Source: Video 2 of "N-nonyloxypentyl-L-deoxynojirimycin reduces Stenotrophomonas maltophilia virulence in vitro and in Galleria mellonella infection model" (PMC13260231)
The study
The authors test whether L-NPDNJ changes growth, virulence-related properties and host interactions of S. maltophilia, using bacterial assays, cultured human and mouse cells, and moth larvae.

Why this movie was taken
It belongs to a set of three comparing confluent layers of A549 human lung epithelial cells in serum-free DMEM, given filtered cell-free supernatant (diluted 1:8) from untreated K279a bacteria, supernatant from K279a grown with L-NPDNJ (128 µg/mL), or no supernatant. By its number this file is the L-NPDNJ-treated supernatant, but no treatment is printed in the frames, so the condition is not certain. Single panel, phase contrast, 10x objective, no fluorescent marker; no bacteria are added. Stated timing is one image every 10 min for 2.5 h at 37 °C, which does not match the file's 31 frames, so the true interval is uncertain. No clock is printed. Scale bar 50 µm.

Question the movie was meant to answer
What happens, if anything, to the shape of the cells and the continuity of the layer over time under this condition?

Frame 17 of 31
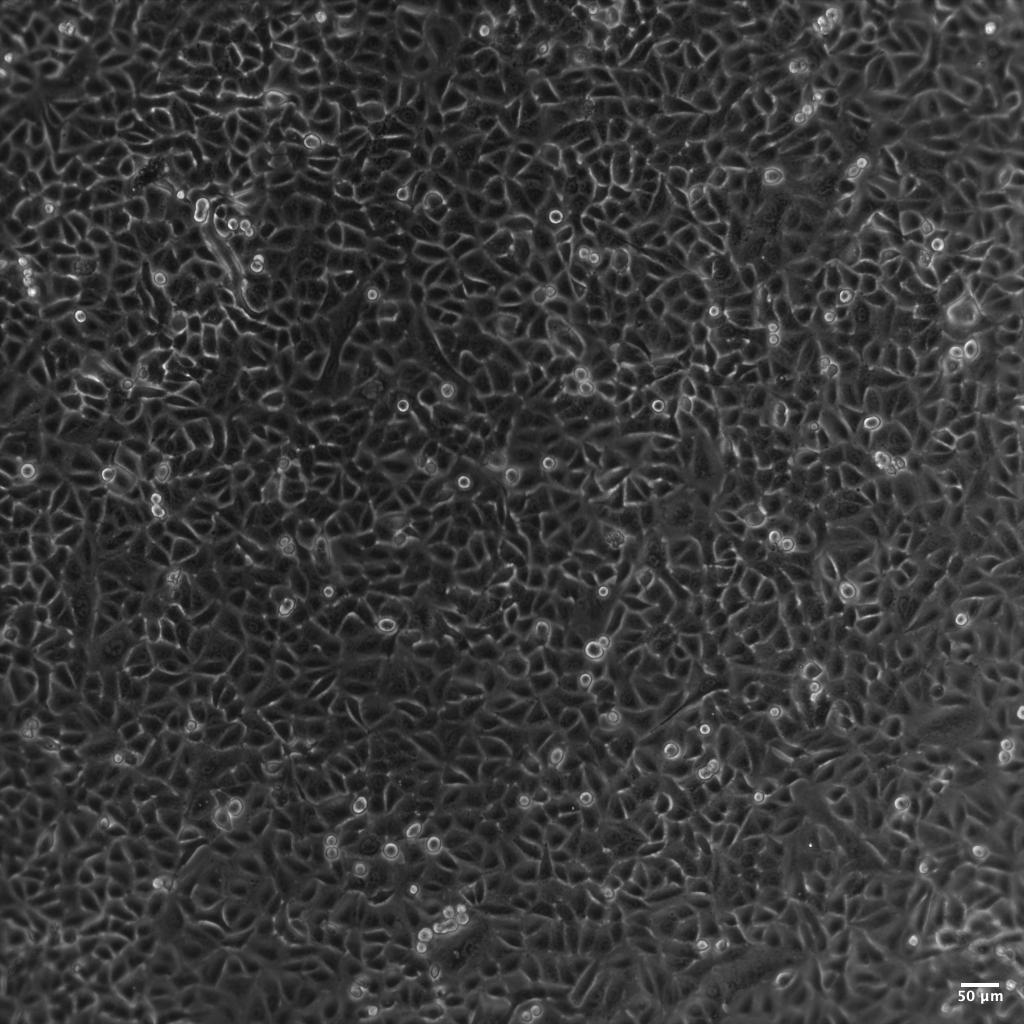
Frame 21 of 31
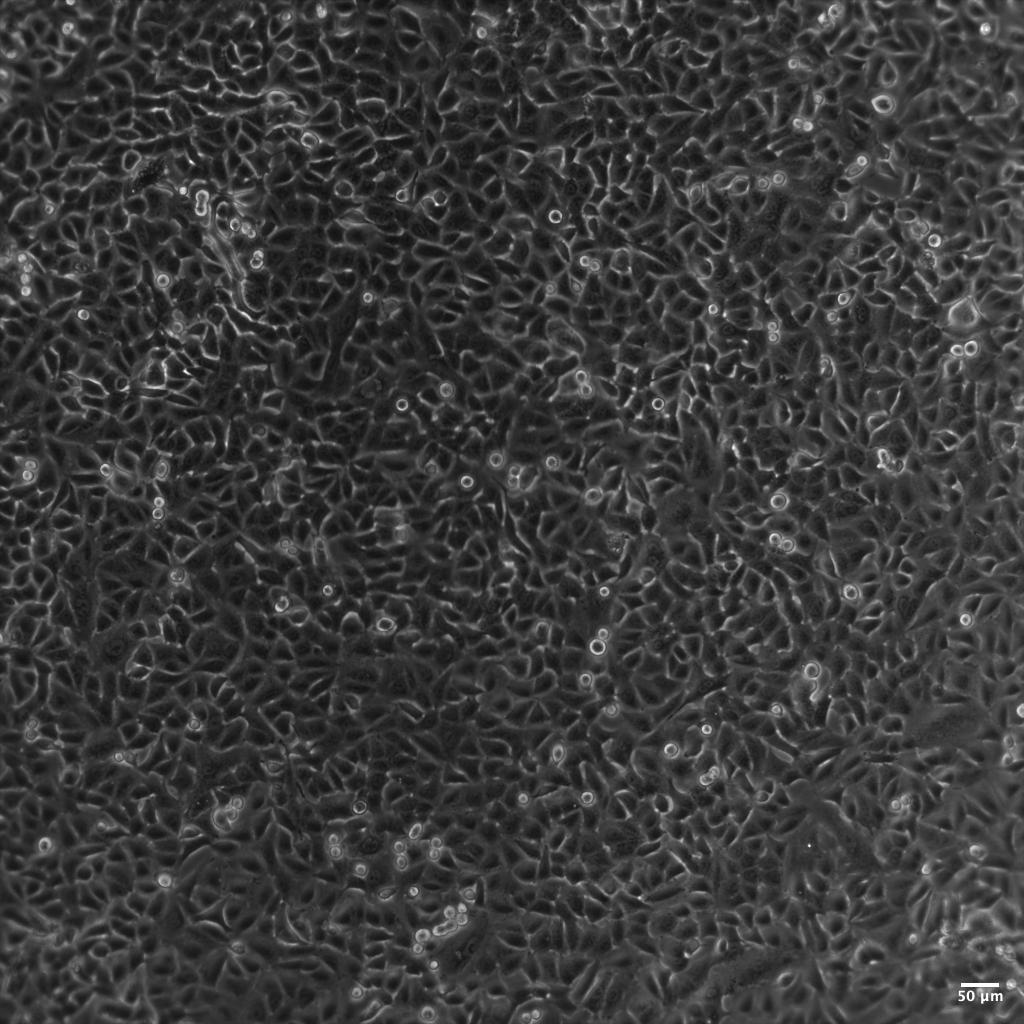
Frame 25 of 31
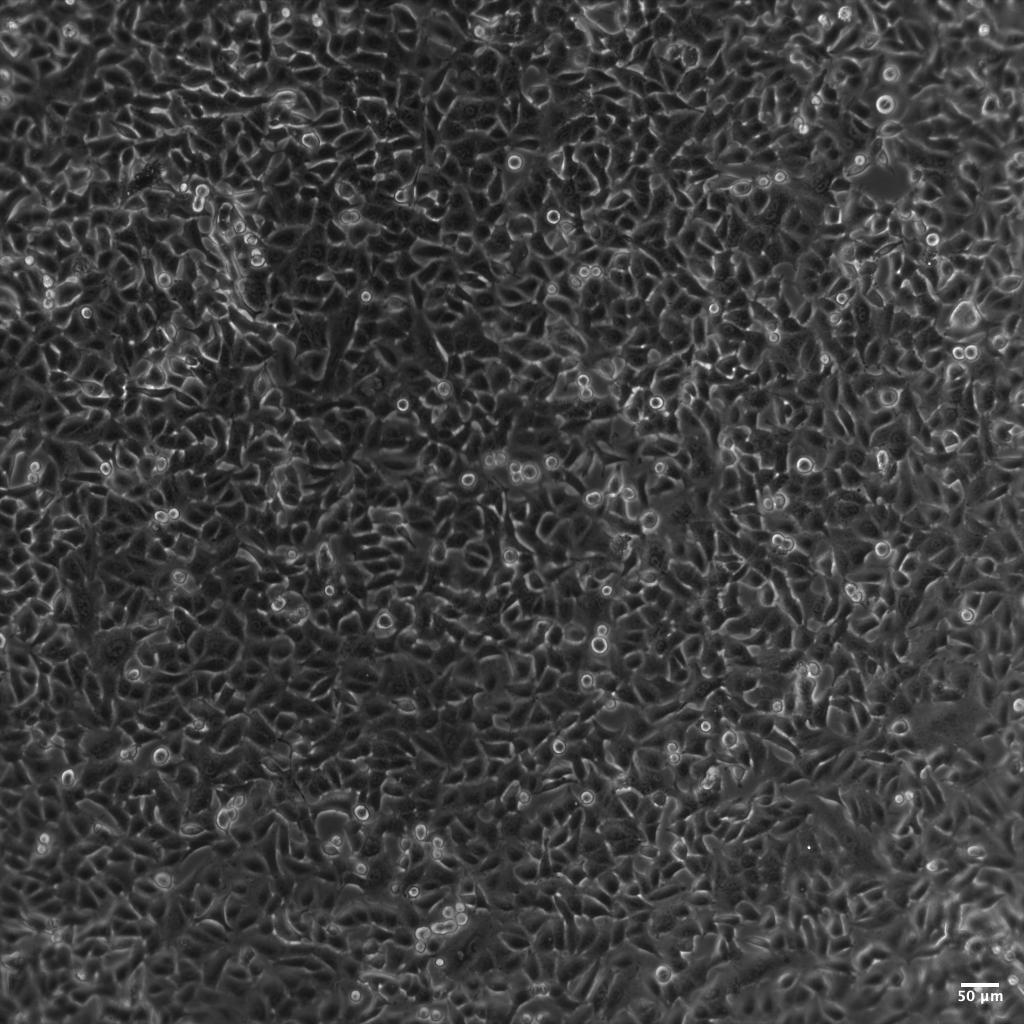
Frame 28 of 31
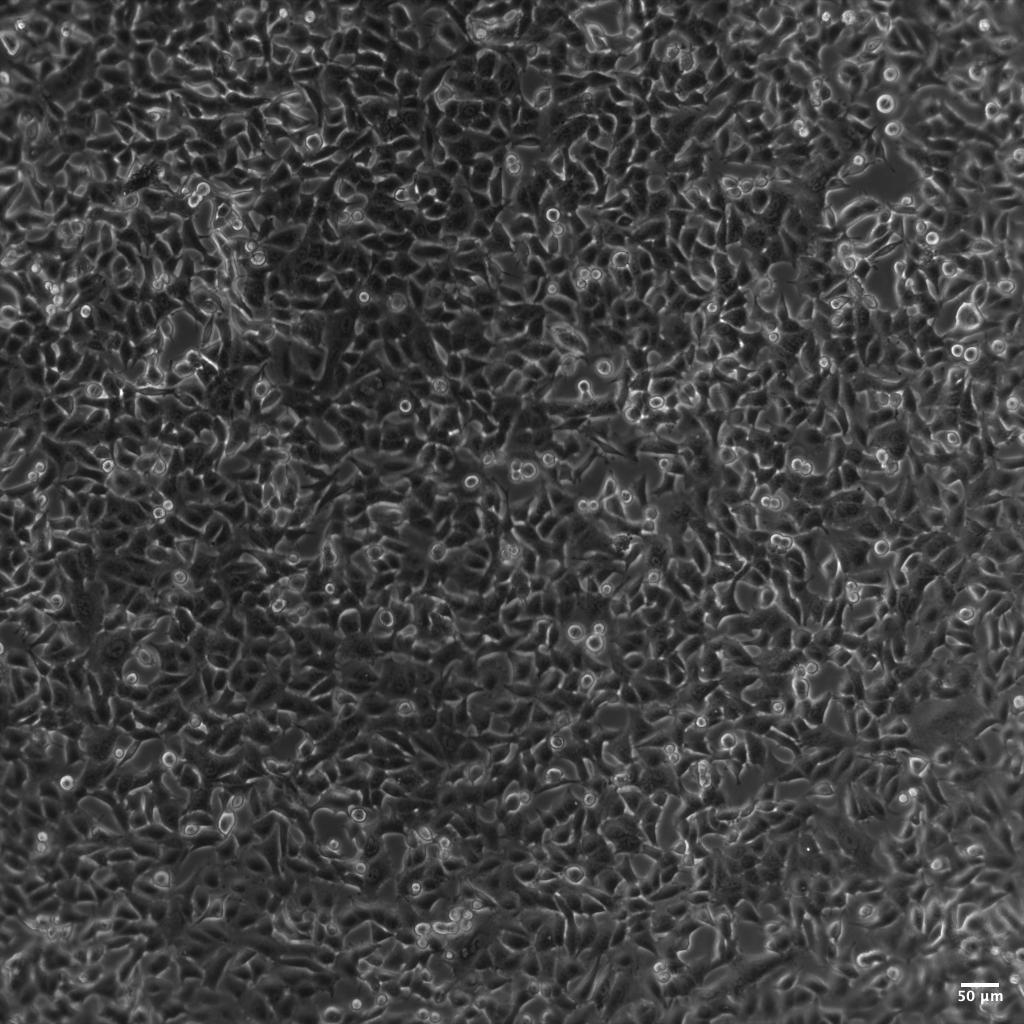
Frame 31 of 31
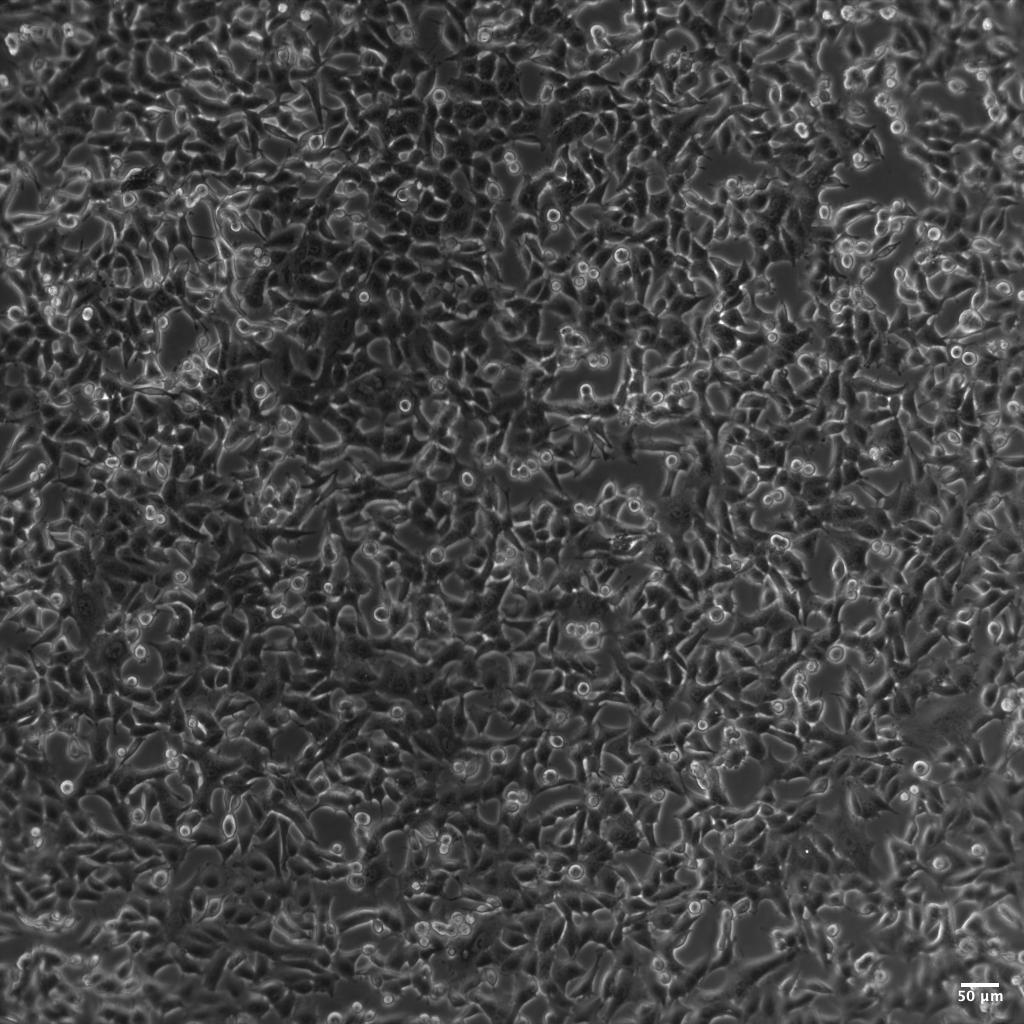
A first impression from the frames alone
Several gaps, not just the first, open beside recently divided or rounded cells. Seen: one late gap surrounds a rounded pair whose parent split near frame 15. Another opens next to the pair formed near frame 8, and the long cleft borders rounded pairs. The summary raised this idea from a single site, so these sites make it more testable. Inference: a rounded cell gives up much of its matrix contact and interrupts tension transmission, so unspread daughters could act as defects from which tears start. Round cells are common in this half, so proximity may be chance.

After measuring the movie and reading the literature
Some cell-sheet holes open near earlier cell rounding
In one film of lung cells exposed to bacterial secretions, 18 of 67 holes opened within about one cell width of a place where a cell had rounded up earlier, often to divide, where chance placement gives about 7; the other 49 did not, and a second film shows the link only weakly.

A confluent A549 layer, by Figure 6 the L-NPDNJ-supernatant condition, stays closed for about two thirds of the film and then opens many small gaps. The first reader suspected that several start beside recently rounded or divided cells, and warned of chance. The decisive test, blocking mitosis, cannot be run on these files; cause is therefore untested.

The named sites exist, but the order differs between them. At one, rounding (frame 20) and splitting (24) come before the surrounding gap (28-31). Just above, substrate is bared before the cell splits. The first gap opens where four round cells had respread ten frames earlier. The cleft opens while a neighbour divides.

Across the field I found 67 gaps and 104 new roundings in frames 3-15. Eighteen of 67 gap origins lie within 20 px, about 26 um, of such a rounding; displaced origins give about seven (p<=0.005). With displacement of only 25-50 px it is 17/67 against 13% (p=0.006). Of the 13 earliest gaps, six have one (p=0.004). Fifteen detector settings agree. Cells round throughout show no link. About ten of the 18 filmstrips show round cell, then pair, then gap.

Much speaks against a strong claim. Forty-nine of 67 gaps and 82 of 104 roundings are unlinked. At 30 px the fine-displacement test fails (p=0.10), and roundings that had respread show no significant fine-scale excess (p=0.21). Strict divisions are no closer by median distance. Reading by eye gave 12/24 against 4/24, but without six sites I recognised it is 6/18 against 4/24, p=0.28. In Video 1, which breaks up more completely, the main setting is not significant (14-16 of 113 against 11%) and only loose settings are.

In the no-supernatant movie cells round about as often while detected smooth area stays flat. So rounding does not open a sheet alone; at most it biases where a stressed one gives way. Patches prone to both rounding and detachment remain a serious rival, and rounding just before opening is partly retraction. Weaker adhesion, broken tension transmission and simple loss of coverage are all unmeasured.

The paper reports only total cell-free area and calls this layer intact. The nearest opened paper says division is not needed for holes in MDCK sheets, compatible with the unlinked majority. Six limited searches found no map of toxin-driven gaps against earlier divisions.

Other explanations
1. Chance, because round cells are common. Against: torus and displacement nulls p<=0.006 at 20 px; persistent round cells not enriched. For: many windows and radii tried without formal correction; weak in Video 1. About 10%.
2. Local heterogeneity: thin, crowded or weakly attached patches give both roundings and gaps. For: ratio falls from 2.5 to 2.0 with finer displacement and to 1.3 (p=0.10) at 30 px. Against: excess remains at 15-25 px. About 30%. Untested: no local adhesion or density map was made.
3. Retraction: cells round because the sheet is already failing. For: round cells near origins peak at 45% vs 20% three frames before onset; one named site bares substrate before its cell splits. Against: excess for roundings starting in frames 3-8 (8/67, 12% vs 5%, p=0.016). Explains part of the late association.
4. Detector artefact. Against: visible filmstrips, stable across thresholds, flat negative control. For: several of the 18 hits are not clean mitoses. About 10%.
5. Simple loss of coverage: two small daughters do not refill the parent's area. Fits several filmstrips; not separable here from weakened adhesion.

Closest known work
Nearest opened: PMC13469578 (passages), a model of spontaneous hole formation in MDCK sheets. It says division may contribute, but that mitomycin-C-treated layers still form holes, so division is not necessary. Same: where holes start in a confluent sheet. Differs: no bacterial supernatant; no map of holes against earlier divisions in the passages read. Left as new: the measured spatial excess of earlier rounding at gap origins, in one movie.
PMC11525174 (passages): rupture of suspended monolayers; notes few divisions; no link of cracks to divisions in the passages read.
Abstracts only: PMC6497229 (endothelial gaps prefer three-cell vertices); PMC7132200 (E-cadherin lowered in mitotic rounding, fly); PMC7614879 (substrate contact and respreading in mitosis); PMC7053507 (K279a supernatant and airway barrier). Known background for the mechanism, not the gap result.
Six searches, titles and abstracts of open papers only, found no paper mapping toxin- or protease-driven gaps to earlier mitoses. Absence here is weak evidence.

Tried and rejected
Gap detection with a smoothed-image background missed upper-left gaps; replaced by a fitted substrate-brightness field. Ring matching, ring closure and blob detectors confused junctions with round cells. One random-forest run returned nothing; replaced in a check. Strict automatic division calling was too sparse: 53 events, no shorter median distance. 'Site memory' after full respreading: not supported at fine scale (p=0.21). Scoring by eye was only partly blind and not significant without recognised sites. Windows and radii were not fixed in advance or corrected for number. The classifier was trained on one main-movie frame, so Video 1 detection is poorer.

